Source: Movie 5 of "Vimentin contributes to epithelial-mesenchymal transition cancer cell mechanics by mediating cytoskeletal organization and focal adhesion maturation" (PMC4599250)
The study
The authors change the level of vimentin, an intermediate filament protein, in human breast cancer cell lines, by knockdown in MDA-MB 231 and overexpression in MCF7, and examine cell mechanics, cytoskeleton and migration.

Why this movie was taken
It belongs to the single-cell tracking assay. MCF7 cells, normally low in vimentin, carry vimentin fused to PSmOrange (PSmVim); the control with empty vector (PSmVec) is a separate movie. Cells were seeded sparsely for 18 h, then filmed in 1% serum with a 20X objective. Single grey transmitted-light view; no fluorescence is shown. Coloured dots and lines are tracking marks added in analysis, one colour trace per tracked cell, not markers. For MCF7 the stated interval is 15 min over 9 h, which fits 36 frames. No clock or scale bar.

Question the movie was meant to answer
How do individual cells with added vimentin move over time, how far, and along what kind of path?

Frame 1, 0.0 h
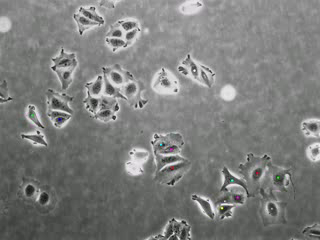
These are probably MCF7 breast cancer cells, an epithelial line that normally holds together through E-cadherin junctions, carries keratin filaments and moves little. A cell crawls when actin polymerisation pushes its front outward, adhesions grip the substrate and myosin pulls up the rear; a lasting front-rear axis keeps the path straight. Vimentin, typical of mesenchymal cells, is known from other work to stiffen the cytoplasm, interact with actin and microtubules, and help stabilise polarity. The experiment asks whether adding it makes single cells travel farther or straighter, although expression in each cell cannot be seen here.

After 18 h of attachment, most cells are spread but still epithelial in habit, sitting in islands of two to about eight with closely apposed borders. Their free margins carry many small phase-dark tips, probably ruffles or thickened protrusions, often at several places around one cell or island, so many lack a single clear front. A few isolated cells are spindle-shaped or triangular, suggesting a polarised axis. Rounded, bright cells are weakly spread, and could be dividing, detaching or dying. Several tracked cells touch neighbours, so adhesion may restrain or drag them. No paths exist yet, and shape alone cannot be credited to vimentin without the vector control.

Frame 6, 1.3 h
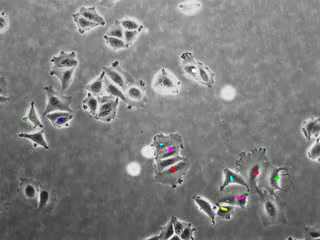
Over this first stretch the cells remodel their edges constantly but hardly travel. Most tracked nuclei shift by less than about one nuclear length, giving short, stubby traces. The dark marginal tips come and go between 15 min samples, probably as actin ruffles form and collapse before adhesions mature enough to pull the body forward. The broad cell in the lower cluster spreads a ruffled fan while its nucleus stays almost in place, and its tracked neighbour draws back on its outer side, leaving thin strands that are probably retraction fibres. Neighbour attachments may add to the drag.

The small tracked spindle cell becomes triangular as a side protrusion appears, so its elongated shape at the start was not a lasting front-rear axis.

Beside the middle cluster, a stack of four cells of which three are tracked, one cell of a poorly spread pair rounds fully by 0.8 h; its partner reaches to the cluster's edge, then separates and rounds there by 1.3 h. Mitotic rounding or loss of adhesion could explain this; neither cell has divided yet.

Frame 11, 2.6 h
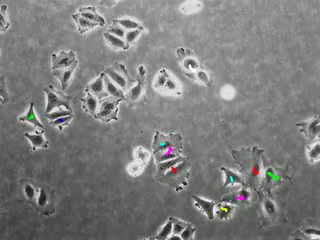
The two cells that rounded beside the middle cluster now re-spread, and their timing looks more like mitosis than a simple slip of adhesion. The lower one is round for about 45 min, becomes oval by 1.5 to 1.8 h and flattens by 2.1 h; the upper one runs the same course about half an hour later, oval at 2.1 h and flattening by 2.3 h. Dark marginal spots, probably new ruffles and adhesions, return as each flattens. Elongation before spreading is expected when a mitotic cell divides, but separate daughters cannot be made out yet, so reversible loss of adhesion is still possible.

At the edge of the central cluster, a cell with a rounded body favours one front for now. Its outward ruffle persists while the opposite tip fades by about 2.1 h, then the body elongates toward that ruffle, as expected if contraction follows adhesion at the front.

The tracked cell beside the broad fan-shaped cell gains most of its displacement by 1.5 h, moving inward toward that neighbour, then nearly stops and spreads outward again; this fits recoil after its outer edge retracted. Other traces stay short. Ruffling still rarely becomes sustained travel, and vimentin's contribution cannot be judged from this movie alone.

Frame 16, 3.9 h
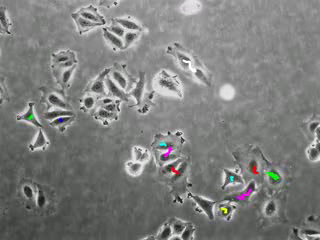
The untracked cell at the edge of the central cluster reverses its polarity. Its outward ruffle is still active at 2.8 h, but fades by 3.1 h as the body rounds. New ruffles then appear at the opposite end, and by 3.6 h the cell has stretched into a spindle with a fan there. Probably the first front lost its adhesions, and Rac-driven actin assembly restarted at the former rear.

Two tracked cells do convert protrusion into travel. In the upper-right pair, the tracked cell flattens and its nucleus follows the outer ruffle, mostly after 3.3 h, while its partner also elongates. Below the fan-shaped cell, a tracked neighbour elongates and its nucleus moves toward its narrowing leading end.

Most other traces barely lengthen, so the limit seems to be holding one front, rather than making protrusions. Beside the middle cluster, the upper of the two re-spreading bodies shows two dark nuclei by 2.8 to 3.1 h, so its rounding was probably a division. The lower body still looks single, and both remain poorly spread.

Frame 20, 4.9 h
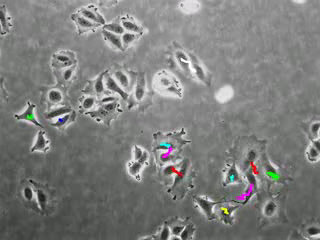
The fan-shaped tracked cell now turns its long-lived protrusion into travel. Its broad, thin lamella advances outward, and its nucleus follows most clearly after 4.4 h, as expected when front adhesions hold long enough for myosin to draw the body forward. The elongated tracked cell behind it moves the same way, its broad rear thinning to a narrow tail. It may be guided or pulled by contact with the cell ahead, so this is not clearly independent migration. By 4.4 h a thin strand links its rear to the nearby spindle cell; this could be a stretched tail, a protrusion or a cell-cell tether.

At the edge of the central cluster, the reversed cell spreads rather than travels. Its dark ruffles flatten into a smooth lamella by 4.6 h while its body stays beside the cluster.

The poorly spread group beside the middle cluster flattens further and ruffles around its margin. Its upper part separates into two slender bodies by 4.9 h, as daughters would when they regain adhesion and pull apart. Most other tracks barely lengthen, so sustained movement remains uncommon.

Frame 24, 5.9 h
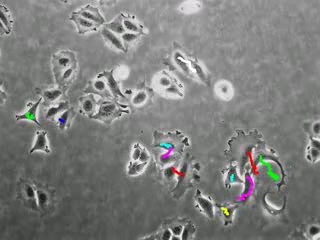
The tracked cell flanking the fan-shaped cell makes the longest sustained move so far. It had recoiled inward early and then drifted back, so its net displacement was small for five hours. The gap between it and the spread cell behind, visible from 4.4 h, now opens wider; from 5.1 to 5.9 h its nucleus covers nearly two nuclear lengths in about 45 min toward the fan cell, while the body bows into an arc with a thin outer extension. Such a burst suggests loss of rear adhesion or neighbour contact, with myosin recoil adding to crawling. The cell behind draws its facing edge into a concave arc by 5.9 h, which suggests tension between remaining adhesions.

The fan cell's nucleus keeps advancing while its front becomes heavily ruffled and gains little ground. Its follower advances more slowly after 5.4 h, and the strand to the spindle cell is lost, so that link was temporary.

The bright group beside the middle cluster, two cells at the start, resolves into about four by 5.4 h, so both early roundings were probably divisions.

In the central cluster, one cell retracts and rounds by 5.9 h, either entering mitosis or losing adhesion. The reversed cell narrows to a thin trailing process, loses it by 5.7 h and draws into an oval body apart from the cluster. Most other traces barely lengthen.

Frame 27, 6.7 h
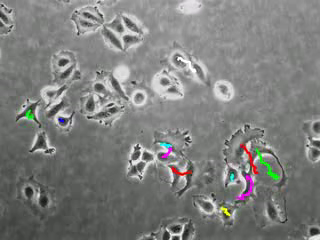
The fan-shaped tracked cell now crawls with a lasting front: its lamella widens into a ruffled crescent, and its nucleus advances on nearly the same heading. A ragged, phase-bright zone behind it suggests rear retraction. Its follower's nucleus stays almost in place, so the leader's advance is not simply carried by cell-cell pushing or pulling. The flanking cell slows after its burst. The concave cell behind it re-spreads by 6.4 h, so its arc was a temporary contraction.

In the middle cluster, the outer tracked cell shifts its weight onto its thin outer lamella: the dark ruffles there flatten by 6.2 h and its narrow body advances into the sheet. Behind it, an untracked neighbour lets go. Between 6.4 and 6.7 h the place where this neighbour's nucleus lay empties to thin strands, and its body lies drawn out behind the tracked cell, which fits sudden rear release. The two may be pulling on each other.

Other cells lose spreading. One at the central cluster's edge rounds fully, and the short-track cell near the triangular tracked cell partly rounds, as does a nearby untracked cell. None of these has divided yet, so mitotic entry and weakened adhesion both remain possible.

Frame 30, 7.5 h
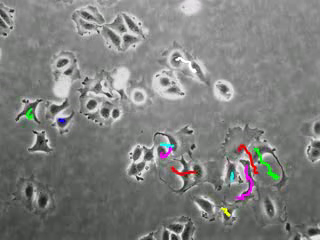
Traction in the middle cluster now pulls cell bodies toward their thin outer sheets. The outer tracked cell keeps going: its nucleus rounds up within the outer lamella by 7.5 h. The untracked cell behind it is stretched into thin concave arcs, still anchored at a few points. The broad tracked neighbour does likewise. By 7.2 h its inner side draws into a dark arc, then its nucleus shifts outward, probably through myosin tension against the few rear adhesions left. The inner tracked cell does the opposite and begins to back along its earlier path.

The fan-shaped cell loses its heading. Its nucleus stops advancing and hooks sideways as its edge ruffles soften. Its follower moves up again, so the two move out of step.

The untracked cell near the triangular tracked cell is fully round by 6.9 h, and its bright body elongates by 7.5 h. The round cell at the central cluster's upper edge also becomes elongated and two-lobed by 7.5 h. Both probably are dividing, although separate daughters cannot be made out. The spindle cell beside the upper one is pushed aside or covered, with its tail still visible. In the same cluster, the lower cells flatten around rounder nuclei.

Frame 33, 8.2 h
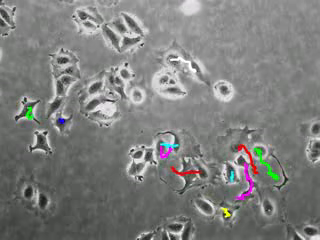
Two rounded cells probably complete mitosis, so their loss of spreading now looks like division rather than weakened adhesion. Near the triangular tracked cell, the bright elongated body seen at 7.5 h is replaced by flattened cells by 7.7 h, and two extra nuclei extend the neighbouring pair into a column by 8.0 h. The round body at the central cluster's upper edge likewise gives way to small, flattening cells, ruffling by 8.0 h. Daughters probably re-spread this fast by regrowing focal adhesions as mitotic cortical tension falls; the furrow itself falls between samples.

In the same cluster, a lower cell loses its flat appearance abruptly at 8.2 h, from rounding or retraction.

Migration slows. The fan cell's nucleus stalls although its lamella stays spread, and its follower shortens into a compact body. The flanking cell draws its body into a rounded mass, leaving its curved extension as a thin strand. The middle cluster's outward-moving cells gain only a little ground.

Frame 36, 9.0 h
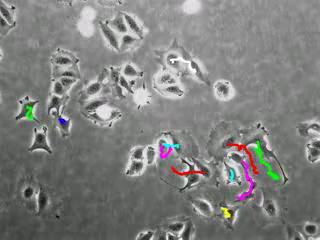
The leading fan-shaped cell repolarises instead of resuming its old heading. Its lamella smooths and broadens sideways by 8.7 h, and its nucleus then moves that way, bending the path. Its compact follower stretches and shifts the same way, perhaps through contact.

The flanking cell's rounding was a pause: ruffles appear ahead of it by 8.5 h, then the body flattens into a broad front by 9.0 h, trailing its old extension as a tail. Actin growth and new adhesions probably rebuilt a front on its earlier heading.

A pair of cells beside the four-cell island at the field's edge, well spread until now, rounds up, one cell by 8.5 h and its partner by 9.0 h. Mitotic entry is likely, since other cells that rounded like this divided, but loss of adhesion is not excluded. The round cell beside the central cluster turns bright with radial spikes, probably retraction fibres, and a lower cell of that cluster stays bright and rounded.

Over 9 h, a few cells travelled along bending paths while many stayed local; attributing either behaviour to vimentin needs the vector control.

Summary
These breast cancer cells crawl when actin-driven protrusions stay adherent long enough for myosin to pull the nucleus and rear after them. Until about 2.6 h most cells ruffled at several edges and stayed put, so holding one front seemed to be the limit. From 3.9 h the fan-shaped cell and its follower advanced. The flanking cell burst forward at 5.1–5.9 h, and a middle-cluster cell pulled onto its outer lamella from 6.2 h while its untracked neighbour peeled off behind it. The fan cell lost its heading by 7.5 h and turned sideways by 9.0 h.

Division interrupted adhesion. The poorly spread pair beside the middle cluster rounded at 0.8–1.3 h, re-flattened by 2.3 h and was about four cells by 5.4 h. Two further rounded bodies elongated at 7.5 h and were replaced by extra flattened cells by 7.7–8.2 h. More cells rounded at the end, with their fate unseen.

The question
The movie answers partly. By 9.0 h, four of eleven tracked cells had net displacements of roughly three nuclear lengths: the fan cell, its follower, the flanking cell and one middle-cluster cell. The tracked cell of the upper-right pair moved about two. Paths were directional but bent or bursty, with pauses. The others stayed within about one or one and a half nuclear lengths, and one middle-cluster cell nearly doubled back. The frames at 2.6, 5.9, 7.5 and 9.0 h show this. Absolute speed needs a scale bar, and many tracked cells touch neighbours, so these are not purely single-cell paths.

In the paper's other island-forming movie, probably the empty-vector control, none of the nine coloured traces spans more than about one nuclear length in the same number of frames. That fits more travel with added vimentin, but it is one field each, with cells chosen for tracking and expression unseen, and six of the eleven cells here also stayed local. Any change in straightness cannot be judged when the control paths are so short.

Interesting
1. Shape alone does not predict travel. The tracked triangular cells barely move, although angular shapes might suggest motility, and the cells that go far include one with a broad fan and one that is narrow. In the probable control, some island cells spread broad lamellae yet stay put. How long one front lasts, perhaps varying with vimentin level, may matter more; in other cells vimentin supports microtubule stability and polarity (PMC11285968). Confidence is moderate for the pattern and low for the cause. Test: relate PSmOrange intensity and lamella lifetime to each track, in both lines.

2. Moving cells keep long tails and concave arcs, and some jump suddenly. Slow rear detachment may store tension that is released in bursts. Confidence is moderate. Test: image paxillin and myosin at shorter intervals, use traction force microscopy, and cut tails with a laser.

3. Neighbouring cells round nearly together: the early pair within about half an hour, and the pair beside the four-cell island at 8.5–9.0 h. They may be sisters still in cell-cycle step. Confidence is moderate to high that the early pair divided, moderate for the late pair and low that they are sisters. Test: label chromatin, film for two cycles, and compare sisters with unrelated neighbours.

